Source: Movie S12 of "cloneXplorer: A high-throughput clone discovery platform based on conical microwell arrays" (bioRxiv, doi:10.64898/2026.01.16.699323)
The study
The authors build an instrument that images thousands of conical microwells over days and picks out chosen cells. They use it to isolate human T cells from blood, expand each into a cell line, and re-challenge the lines with antigen.

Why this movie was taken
It is part of the cytotoxicity assay on expanded T cell lines. One microwell is loaded with one T cell of line F12 (0 h), then three K562 antigen-presenting cells (APCs, imaged at 1 h) that carry HLA-A*02:01 and were pulsed with 500 nM MART1 peptide. A companion movie uses DMSO-pulsed APCs. Left to right: brightfield (BF), GFP (labels the APCs, so their fate can be followed) and TXR, which probably shows the PE-labelled antibody detecting secreted IFN-γ on the microwell walls, though the paper does not define this label. A panel may be black because that channel was not acquired. The printed clock runs from 0.0 to 140.4 h over 28 frames. No scale bar; microwell bottoms are about 65 µm wide.

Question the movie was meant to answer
What happens to the T cell and the peptide-pulsed APCs when they share a microwell for several days, and does any IFN-γ signal change?

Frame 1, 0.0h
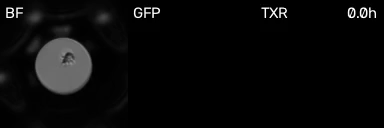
The system is a single human T cell, a descendant of line F12, alone in a microwell before its targets arrive. It will soon share this space with three K562 cells. K562 cells normally display almost no HLA class I, so the HLA-A*02:01 they carry here gives a defined platform for the MART1 peptide. If F12's receptor recognises that complex, a cytotoxic T cell would be expected, from other work, to form a synapse, release perforin and granzymes, secrete IFN-γ and possibly divide. At one T cell to three targets, clearing the well would require serial killing or T cell proliferation, while the K562 tumour cells can themselves multiply. Loss of GFP would report target death, and TXR probably reports IFN-γ captured on the walls.

For now the T cell has no target to engage. It sits off-centre as one compact body, roughly 15–17 µm across judged against the 65 µm well bottom, which is large for a resting T cell and fits an expanded, blast-like one. Its ragged, granular outline suggests ruffles or short protrusions, so it is probably alive and motile, though one frame cannot show movement or exclude poor health. The GFP and TXR panels are black, perhaps not acquired, so they give no IFN-γ baseline.

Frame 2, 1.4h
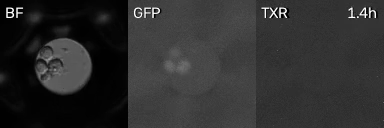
The T cell now has targets within reach: three K562 APCs have arrived and all four cells are clustered against one side of the well. The three large rounded cells, about 13–17 µm across, each match a GFP signal, so they are the APCs. One is clearly dimmer, probably because it expresses less reporter or lies at a different height. The smaller, irregular, GFP-negative body, about 10 µm across, is probably the T cell, touching or nearly touching two APCs. It looks more compact than before, perhaps rounded up or partly hidden beneath a neighbour. It may have crawled there or been swept there during loading, so contact alone does not prove antigen recognition.

The APC nearest the T cell has a ragged, granular edge on that side, which could be T cell protrusions, early membrane damage or debris. All three APCs keep their GFP, so no killing is evident. TXR is uniformly low, giving a baseline; new IFN-γ typically takes hours to accumulate.

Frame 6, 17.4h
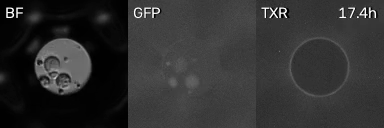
The T cell has probably recognised its targets: it appears to be secreting IFN-γ while at least one APC breaks down. TXR is still flat at 5.4 h, but a faint ring appears along the well wall at 9.4 h and roughly doubles by 17.4 h, as expected if cytokine accumulates on capture antibody. That delay fits the hours needed for receptor signalling, IFN-γ synthesis and capture. The companion well with DMSO-pulsed APCs shows no ring over the same hours, which argues against nonspecific antibody binding.

The APCs are round at 5.4 h. Two GFP-negative bodies now touch them: a rounded one about 9 µm across wedged between two APCs, and a ragged, elongated one against the third. Either could be the T cell and the other a fragment. By 9.4 h the APC outlines are ragged and blebbing. By 13.4 h one has shrunk to about 13 µm and small fragments surround the cells. Some fragments carry GFP, so they come from APCs, consistent with granzyme-driven apoptosis. At 17.4 h one GFP-positive cell is shrunken, another is coarsely granular, and the dim one is smooth and enlarged, perhaps swelling or still viable. The roughly 10 µm body between them may be the T cell. Killing looks under way but incomplete.

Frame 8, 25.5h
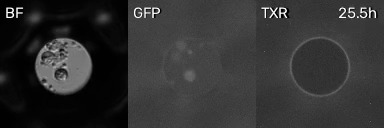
The T cell's IFN-γ continues to build up while two of the APCs go on breaking down. The TXR ring rises by about another third between 17.4 and 25.5 h, in smaller steps than before, so secretion has probably slowed, or capture is nearing saturation, without stopping.

By 21.4 h the smooth, swollen APC is no longer recognisable. A clump of bleb-like fragments has appeared beside two smaller, granular bodies with weak GFP, and by 25.5 h this side of the well holds coarse debris and one ragged body. The smooth cell was therefore more likely dying than viable. These two APCs and their fragments still hold roughly four fifths of the GFP they had at 17.4 h, so much of the cytosol remains enclosed. That fits apoptotic blebbing into sealed pieces better than wholesale membrane rupture, at least so far.

The third APC shrinks from about 17 to 15 µm, then holds its size, granular but with its GFP kept. Its membrane is probably intact, though early apoptotic cells can also retain GFP. No APC has divided, but the three in the DMSO companion have not divided by this time either, so this says little about arrest.

The T cell can no longer be identified with confidence. It may be hidden in the clump, and some poorly labelled fragments could even be its own remains.

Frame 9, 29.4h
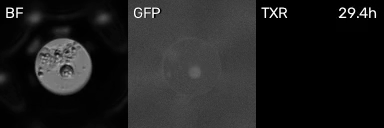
Two of the three APCs now appear to be dead: the last ragged body on the debris side has broken up into fragments mostly a few micrometres across, and the GFP there drops by about 60% in four hours. This sharp loss, after many hours of blebbing with most GFP retained, fits apoptotic bodies turning to secondary necrosis as membranes fail, though degradation of the reporter could add to it. A faint patch of GFP remains in the debris.

The third APC persists as a round, GFP-positive cell about 16 µm across. It has not shrunk further and keeps nearly all its GFP, so its membrane is probably still intact. It could have escaped a lethal hit, or be dying more slowly; it has not divided.

The fragments have spread into a looser field reaching this survivor. A motile T cell could be stirring them, but so could fluid movement, and no body among them can be identified as the T cell. Whether a killer remains to attack the last target is therefore unknown. TXR is entirely black, probably not acquired, so it does not show that IFN-γ was lost. A thin ring on the well wall, which emerged in the GFP panel around 13 h, is still present and strengthening. It is absent from the DMSO companion, so it may be weak spill-over from the IFN-γ label, or GFP released by dead APCs that has stuck to the wall.

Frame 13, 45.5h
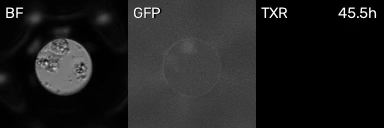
The last APC is now probably dying, and the T cell seems to have survived to reach it. At 37.5 h an irregular, GFP-negative body about 11 µm across, with a trailing extension, presses against this APC. By 41.5 h an elongated body about 25 µm long lies nearby, a shape typical of a crawling T cell, although strung-out debris could mimic it. This weakens the earlier possibility that the T cell had died among the fragments.

The APC was already enlarging before that contact, from about 16 µm at 29.4 h to about 17 µm at 37.5 h. Afterwards it lies against the well wall, swells to about 20 µm by 45.5 h and loses its dark, refractile look. Its GFP becomes fainter and more diffuse, but most of the total is kept, so the reporter is mainly diluted in a swelling cell rather than lost. The membrane is therefore leaking water and ions more than protein, or has not yet opened widely. Perforin and granzyme damage would fit, delivered either at this contact or many hours earlier, but no hit is visible and spontaneous death is possible.

Debris has gathered into separate clusters, perhaps moved by the T cell. One still carries a trace of GFP, and either could hide the T cell at 45.5 h. TXR remains uninformative.

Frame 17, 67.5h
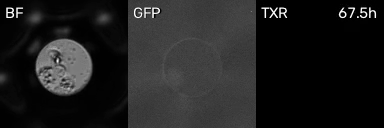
The T cell has stayed alive beside its last, dying target and may now be dividing. At 55.5 h a smooth, GFP-negative, elongated body about 23 µm long lies between the debris clusters, unlike the coarse corpses and typical of a crawling T cell. By 61.5 h two such bodies appear side by side, one tapered and one compact, about 13 µm across. At 67.5 h they still touch, one strongly refractile. Antigen-driven proliferation would fit, but no cleavage is captured, and the second body could have emerged from a clump or be partly debris.

The last APC is coarsely granular and about 20 µm across, with its GFP spread into a faint haze. The haze is dim because it is spread out: its total is still about 70% of the value at 25.5 h. The cell looks dead or dying, yet has not spilled most of its cytosolic protein, so either its membrane still holds large molecules or the GFP is trapped inside. By contrast, the trace of GFP left in the other debris disappears between 49.5 and 55.5 h. The haze marks this body being displaced around the well and then across it, probably pushed by the T cell, though fluid drift is possible. No new GFP-positive cell appears, so no APC seems to be regrowing. TXR remains uninformative, while the thin wall ring in the GFP panel persists.

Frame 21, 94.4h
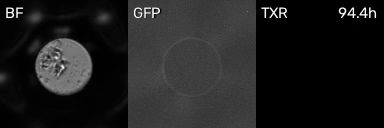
The last APC loses its remaining GFP abruptly: the haze that still held about 70% of its earlier total at 67.5 h is gone by 73.5 h and does not return. Slow decay or bleaching would not do this in six hours, so the corpse most likely ruptured and released its cytosol then, as in secondary necrosis. No GFP-positive target remains or is regrowing, whereas the DMSO companion is crowded with GFP-positive APCs by these hours.

The T cell side of the well stays active. At 73.5 h a thin body or chain about 38 µm long, with a break along it, stretches between two debris clumps, which suggests two crawling cells end to end. By 82.4 h about three smooth, arc-edged bodies, each roughly 13–15 µm across, lie beside the corpses, strengthening the case for T cell division. No cleavage is seen and overlap prevents a firm count. At 88.4 h one rounded body trails a tail into the clump, as a motile T cell would.

The corpses separate, merge into a mass about 26 µm wide, then spread again by 94.4 h, probably because T cells push through them. The T cells may linger because residual peptide–HLA or adhesion molecules on debris hold them. TXR remains uninformative. The wall ring in the GFP panel persists with no GFP-positive cell left, so it is signal on the wall itself rather than glow from living APCs.

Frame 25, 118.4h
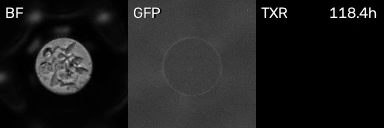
The T cell has almost certainly multiplied, as a single survivor could not supply this many smooth, polarised bodies. About three are suspected at 82.4 h. By 106.4 h roughly six or more spread around the well, and at 118.4 h perhaps eight, though overlap makes the counts rough. They lack GFP and have tapered, tailed shapes up to about 30 µm long, typical of crawling T cells and unlike round K562 cells, so APC regrowth is unlikely.

At 100.4 h two rounded, refractile bodies about 12 µm across lie together, possibly a newly divided pair, but no cleavage is caught. One or two further doublings since 82.4 h would fit T cells driven by earlier receptor signalling and probably supportive cytokines such as IL-2.

The T cells leave the corpses and explore the empty side, then partly converge by 118.4 h into a radiating group, perhaps held by LFA-1–ICAM-1 adhesion or by debris. Granular corpse remnants persist. TXR remains uninformative.

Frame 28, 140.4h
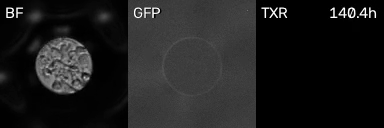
The F12 descendants persist as a crowded population that keeps changing shape and position, and they are probably still dividing. At 124.4 h several are stretched to about 30–35 µm, with one drawn out from the debris. By 136.4 h many have gathered into a group of broader bodies, about 13–20 µm across. At 140.4 h perhaps ten or more occupy most of the well floor, including rounded ones about 11 µm across near the wall. Rounding could mean mitosis, a pause in crawling or early death; no cleavage is caught. About ten cells from one founder would need just over three doublings. Cells and debris have covered nearly the whole floor since 118.4 h, so overlap hides further increase and the frames cannot tell whether growth has slowed.

GFP inside the well stays at background, so no labelled APC has regrown. In the DMSO companion at the same hour, GFP-positive APCs fill the well. One T cell therefore probably cleared three targets and founded a small clone here, and the contrast supports a need for MART1, although it rests on one well of each kind. TXR supports early IFN-γ secretion and is black now. The wall ring in the GFP panel remains, roughly twice as strong as at 29.4 h. If it is spill-over, captured IFN-γ is still on the wall, but stuck protein or wall autofluorescence is not excluded.

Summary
A T cell receptor that recognises peptide–HLA can trigger killing, IFN-γ release and division, each on its own timescale. One F12 T cell sits alone at 0 h and shares its well with three intact GFP-positive APCs by 1.4 h. By 9.4 h the APCs bleb and a TXR ring, probably captured IFN-γ, appears on the wall; it is still rising, in smaller steps, at 25.5 h. Two APCs fragment while keeping most GFP to 25.5 h, then lose about 60% of it by 29.4 h, probably as membranes fail. The third enlarges slowly from 25.5 h, is touched by a probable T cell at 37.5 h, and is swollen and dim by 45.5 h. It still holds about 70% of its GFP at 67.5 h, then loses it all by 73.5 h. GFP-negative, crawling bodies increase from one or two at 55.5–67.5 h to about three at 82.4 h, eight at 118.4 h and perhaps ten or more at 140.4 h. These are most likely F12 descendants. Perforin, granzymes and the synapse are inferred from other work, and no division is caught directly.

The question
The movie answers most of it. All three APCs are lost without regrowth: fragmentation and GFP loss at 17.4–29.4 h and decline of the last APC to 73.5 h show this well. The T cell lineage survives and almost certainly expands (82.4–140.4 h), though identity rests on shape and missing GFP. TXR rises from flat at 5.4 h to a wall ring that strengthens about threefold from 9.4 to 25.5 h, consistent with IFN-γ secretion; from 29.4 h the panel is black. In the DMSO companion, TXR stays flat to 25.5 h and GFP-positive APCs multiply from three to a full well. That contrast supports a peptide-dependent response and shows that such wells allow APC growth, but it is one well of each kind. It leaves open how each APC died, and wells of pulsed APCs without a T cell would still help.

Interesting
1. The third APC outlasts the others by a day or more, and its swelling begins before the contact at 37.5 h. It may be dying slowly from an early hit, or the T cell may kill serially after a pause. In other tumour targets, sublethal T cell hits can be repaired or add up to death (PMC8410835). Confidence is moderate to low. Test: label the T cell and add caspase and calcium reporters, imaging every few minutes.

2. This APC dims mainly by spreading its GFP, then empties within six hours, about a day after it has swollen. Swelling and full membrane rupture are probably separate steps, the second perhaps driven by gasdermin E, which speeds secondary necrosis in other cells (PMC8720079). The timing is fairly sure, the cause unknown. Test: a membrane-impermeant dye, with and without gasdermin E.

3. A thin wall ring grows in the GFP panel from about 13 h and lasts to 140.4 h; none is seen in the DMSO well before its APCs crowd it. It could be spill-over from captured IFN-γ label, suggesting secretion continued after TXR stopped, or GFP stuck to the wall. Confidence is low, because its pattern around the wall does not match TXR. Test: acquire TXR to the end, and repeat with unlabelled APCs.

